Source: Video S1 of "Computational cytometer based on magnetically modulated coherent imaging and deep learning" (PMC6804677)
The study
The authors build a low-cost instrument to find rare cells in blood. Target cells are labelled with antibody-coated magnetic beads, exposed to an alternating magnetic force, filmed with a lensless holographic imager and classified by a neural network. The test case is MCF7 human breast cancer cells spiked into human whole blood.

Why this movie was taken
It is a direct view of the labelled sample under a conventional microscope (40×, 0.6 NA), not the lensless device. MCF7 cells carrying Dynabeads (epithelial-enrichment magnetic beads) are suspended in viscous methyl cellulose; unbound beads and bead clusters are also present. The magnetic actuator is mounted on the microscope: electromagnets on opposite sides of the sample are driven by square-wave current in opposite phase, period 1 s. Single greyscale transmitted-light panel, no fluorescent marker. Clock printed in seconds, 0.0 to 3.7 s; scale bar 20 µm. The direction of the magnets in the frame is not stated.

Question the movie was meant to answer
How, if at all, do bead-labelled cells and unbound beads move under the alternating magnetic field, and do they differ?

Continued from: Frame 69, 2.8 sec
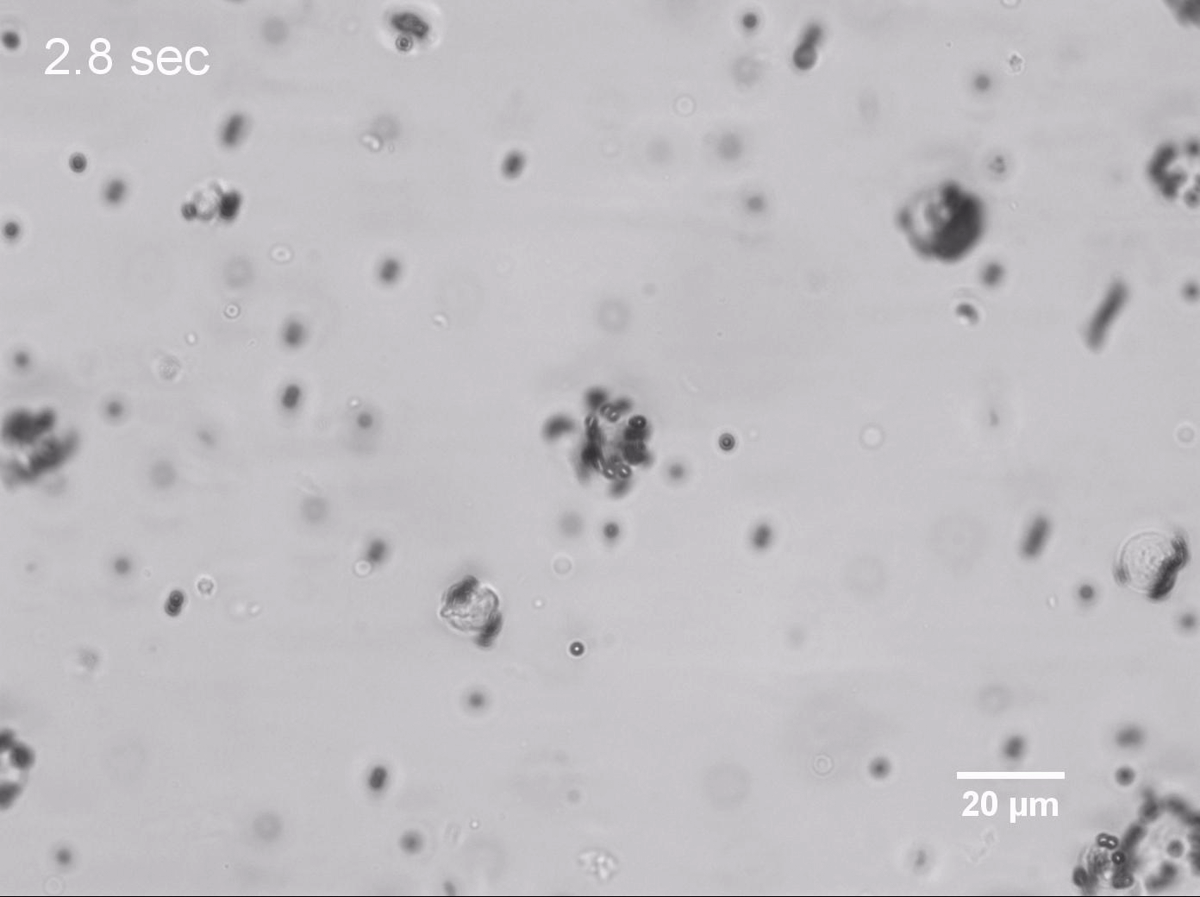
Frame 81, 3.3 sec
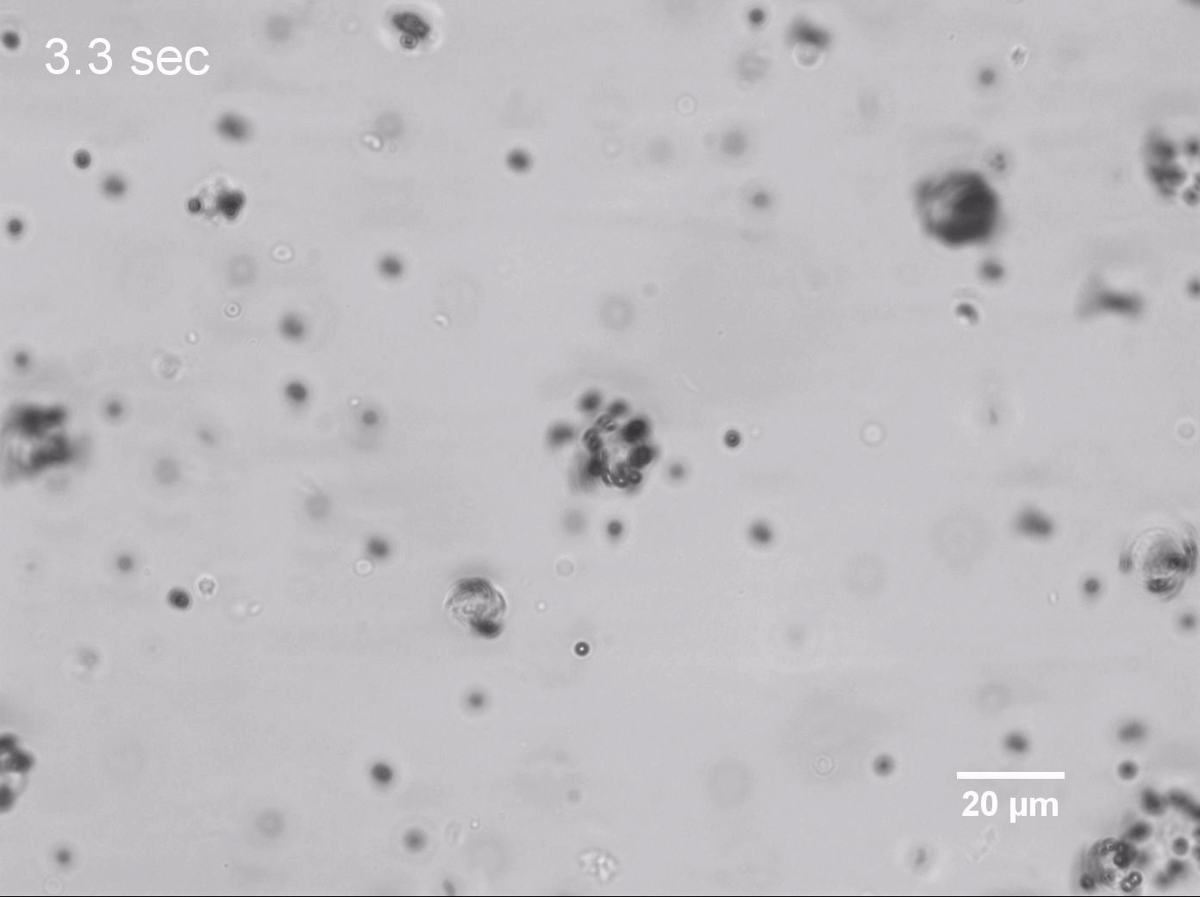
The bead-laden cells complete the turn still under way at 2.8 s, pause near 3.0 s, then swing back faster, closely repeating the sequence of one period earlier. The long free rod steepens, starts leaning back by 3.1 s, and lies blurred and shortened past horizontal at 3.3 s. Shorter rods flip tilt too, as expected if one rotating field axis drives them all.

The lopsided cell shows separate beads on its paler face during the pause, then darkens and rounds up as its dense side rolls across. It also travels about 4 µm, more than in earlier half-periods, while the separated bead pair beside it hardly moves but turns with the rods. That contrast shows that the pair is no longer carried by the body. On both pale bodies, rim chains sweep over the face and smear into arcs, good evidence that the whole body rotates. The central cell instead extends a bead stack nearly parallel to the rod and withdraws it while its outer beads largely keep their order, again favouring a pivoting chain with limited body rotation.

Single beads creep about 1 µm, mostly during the swing-back, while most bead-free bodies move less than 0.7 µm. This timing suggests a magnetic gradient that switches with the magnets, with some entrainment of the medium.

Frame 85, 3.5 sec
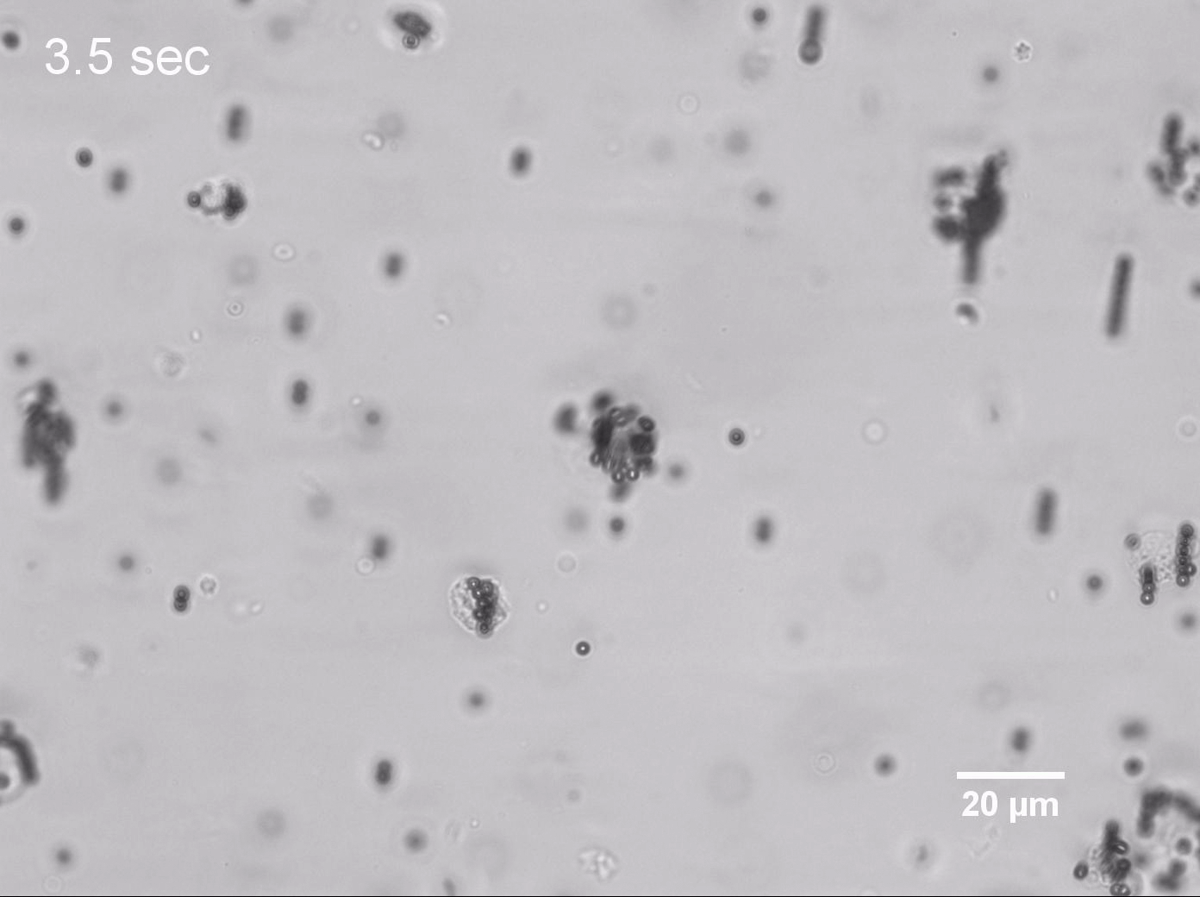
The magnets drive the bead-laden cells through the rest of their turn, fast at first and then slower as they approach alignment. The long free rod goes from blurred and foreshortened to nearly upright by 3.4 s, then leans slightly past upright by 3.5 s, and shorter rods reach similar tilts.

The lopsided cell unrolls nearly in step. Its rounded dense side opens into separate beads, and a full tail re-forms by 3.4 s with its end close to where the separated bead pair had been, then swings under the body. The pair no longer stands apart, so it has probably linked back on as the chain came into line with the field, as in earlier cycles. On the pale bodies, smeared arcs resolve into distinct chains nearly parallel to the rod, again showing bead and body turning together. The central cell only partly closes its ring as a stack emerges below.

Several free beads that looked almost round in mid-turn now appear as upright pairs, so some "single" beads were probably doublets seen nearly end-on. The turn carries objects along: the lopsided cell moves about 1.3 µm, the central cell and rods 2–3 µm, and most bead-free bodies 0.1–0.7 µm.

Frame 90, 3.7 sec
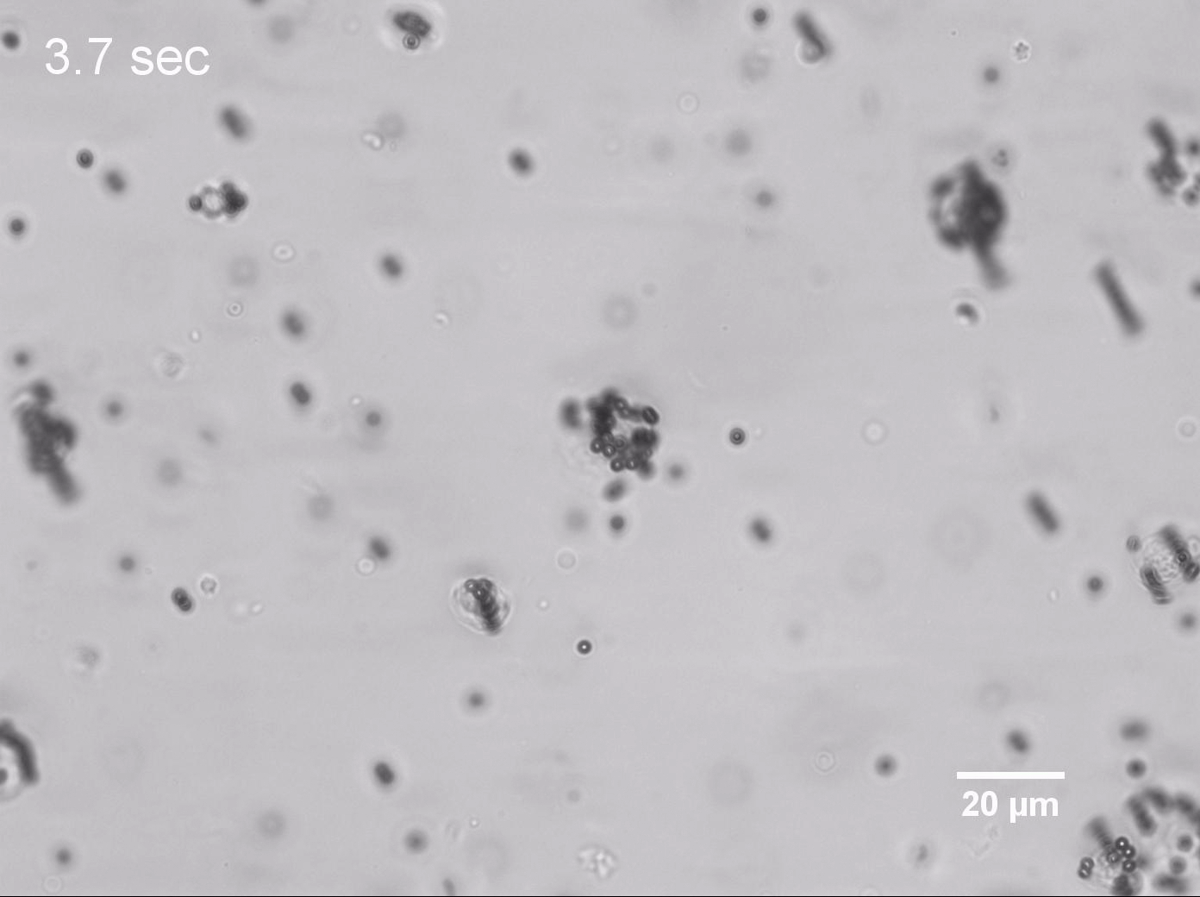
The bead-laden cells reverse again as the field axis swings back, slowly and then faster. The long free rod turns only about 13° by 3.6 s, then roughly another 25° by 3.7 s, about one period after a similar swing. Short rods and bead pairs adopt nearly the same new tilt, supporting the doublet reading.

On the lopsided cell, the tail turns nearly parallel to the rod and blurs, while separate side beads close into a ring as the body rounds up, again suggesting swing plus roll. Chains on both pale bodies tilt alongside the rod. The central cell opens its ring more gradually, and the short stack below it tilts.

The dark body at the top edge does not turn. The bead overlapping it began beside one flank and now lies beneath its centre, so that bead is probably free and passing at another depth, and the body itself may carry no beads. Over the movie, free multi-bead clusters respond as readily as cells, and rods shift back and forth at least as far. What seems to distinguish the cells is how the bound beads and bulky body turn together in depth.

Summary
Magnetised beads pull and twist the cells that hold them, probably through EpCAM. Viscous methyl cellulose damps inertia, so motion follows magnetic force and torque against drag. From 0.0 to 3.7 s, bead-laden bodies and free bead chains rock back and forth with the 1 s drive, with pauses near 0.3, 0.9, 1.5, 2.0, 2.5, 3.0 and 3.5 s. The long rod sweeps about 150–160° each way and foreshortens midway, so the field axis probably swings through depth between the magnets. The lopsided cell shows its beaded face or its dense side as it turns, while chains on the pale bodies sweep from face to rim. The central cell turns more gradually, and one of its stacks pivots. From the second cycle on, the fast turn probably breaks one and then two beads off the lopsided cell's tail; they rejoin when the chain realigns.

Objects also travel. Rods slide 3–4 µm to and fro each cycle, pairs up to about 2 µm and single beads less than 1 µm. By 3.7 s the lopsided cell has moved about 13 µm, while the central cell, the pale bodies and the long rod have moved about 7 µm. Many free beads have moved 3–7 µm in the same direction, but others, including the short rod, under 2 µm. Bead-free bodies in suspension moved 0–3 µm, mostly the same way, and rocked in time with the rods; a few objects that never moved are probably fixed to glass. A biased magnetic pull therefore probably acts together with entrained or height-dependent flow.

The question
The movie answers this partly. It shows clearly that both populations move periodically. At 1.2 and 3.3 s the cells and rods are caught mid-turn, and at 1.9 and 3.7 s they are resolved at different tilts. The difference lies in the kind of motion. Bulky bodies and bound beads roll together in depth, changing their whole profile, whereas free rods and doublets re-tilt and slide. Neither rotation nor travel alone identifies a cell: multi-bead clusters rock as readily, and the long rod drifts about as far as the central cell. Identities are unverified, cells are few, and the rotation of single round beads would be invisible.

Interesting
1. The lopsided cell drifts about twice as far as the central cell. A larger or asymmetric bead load, or rolling near a surface, could explain this. The difference is clear, the cause a guess. Test: count beads per cell in three dimensions, vary height above the surface, and swap the magnet phases.

2. A bead overlapping the dark, non-turning body at the top edge shifts from one flank to beneath its centre, about 5 µm, while the body moves about 1.5 µm. The bead may be passing at another depth, which I favour because free beads drift similarly, or sliding with mobile membrane receptors. Test: z-stacks and a membrane dye, comparing live with fixed cells.

3. The pale bodies, about 11–12 µm across without their beads, carry few beads yet rock through a wide angle, unlike the central cell. That cell spans about 19 µm with its bead shell, so its body may be only slightly larger. The pale bodies may be small MCF7 cells with low EpCAM, or other cells binding beads nonspecifically; I am unsure. Test: EpCAM, cytokeratin, CD45 and nuclear staining after filming.

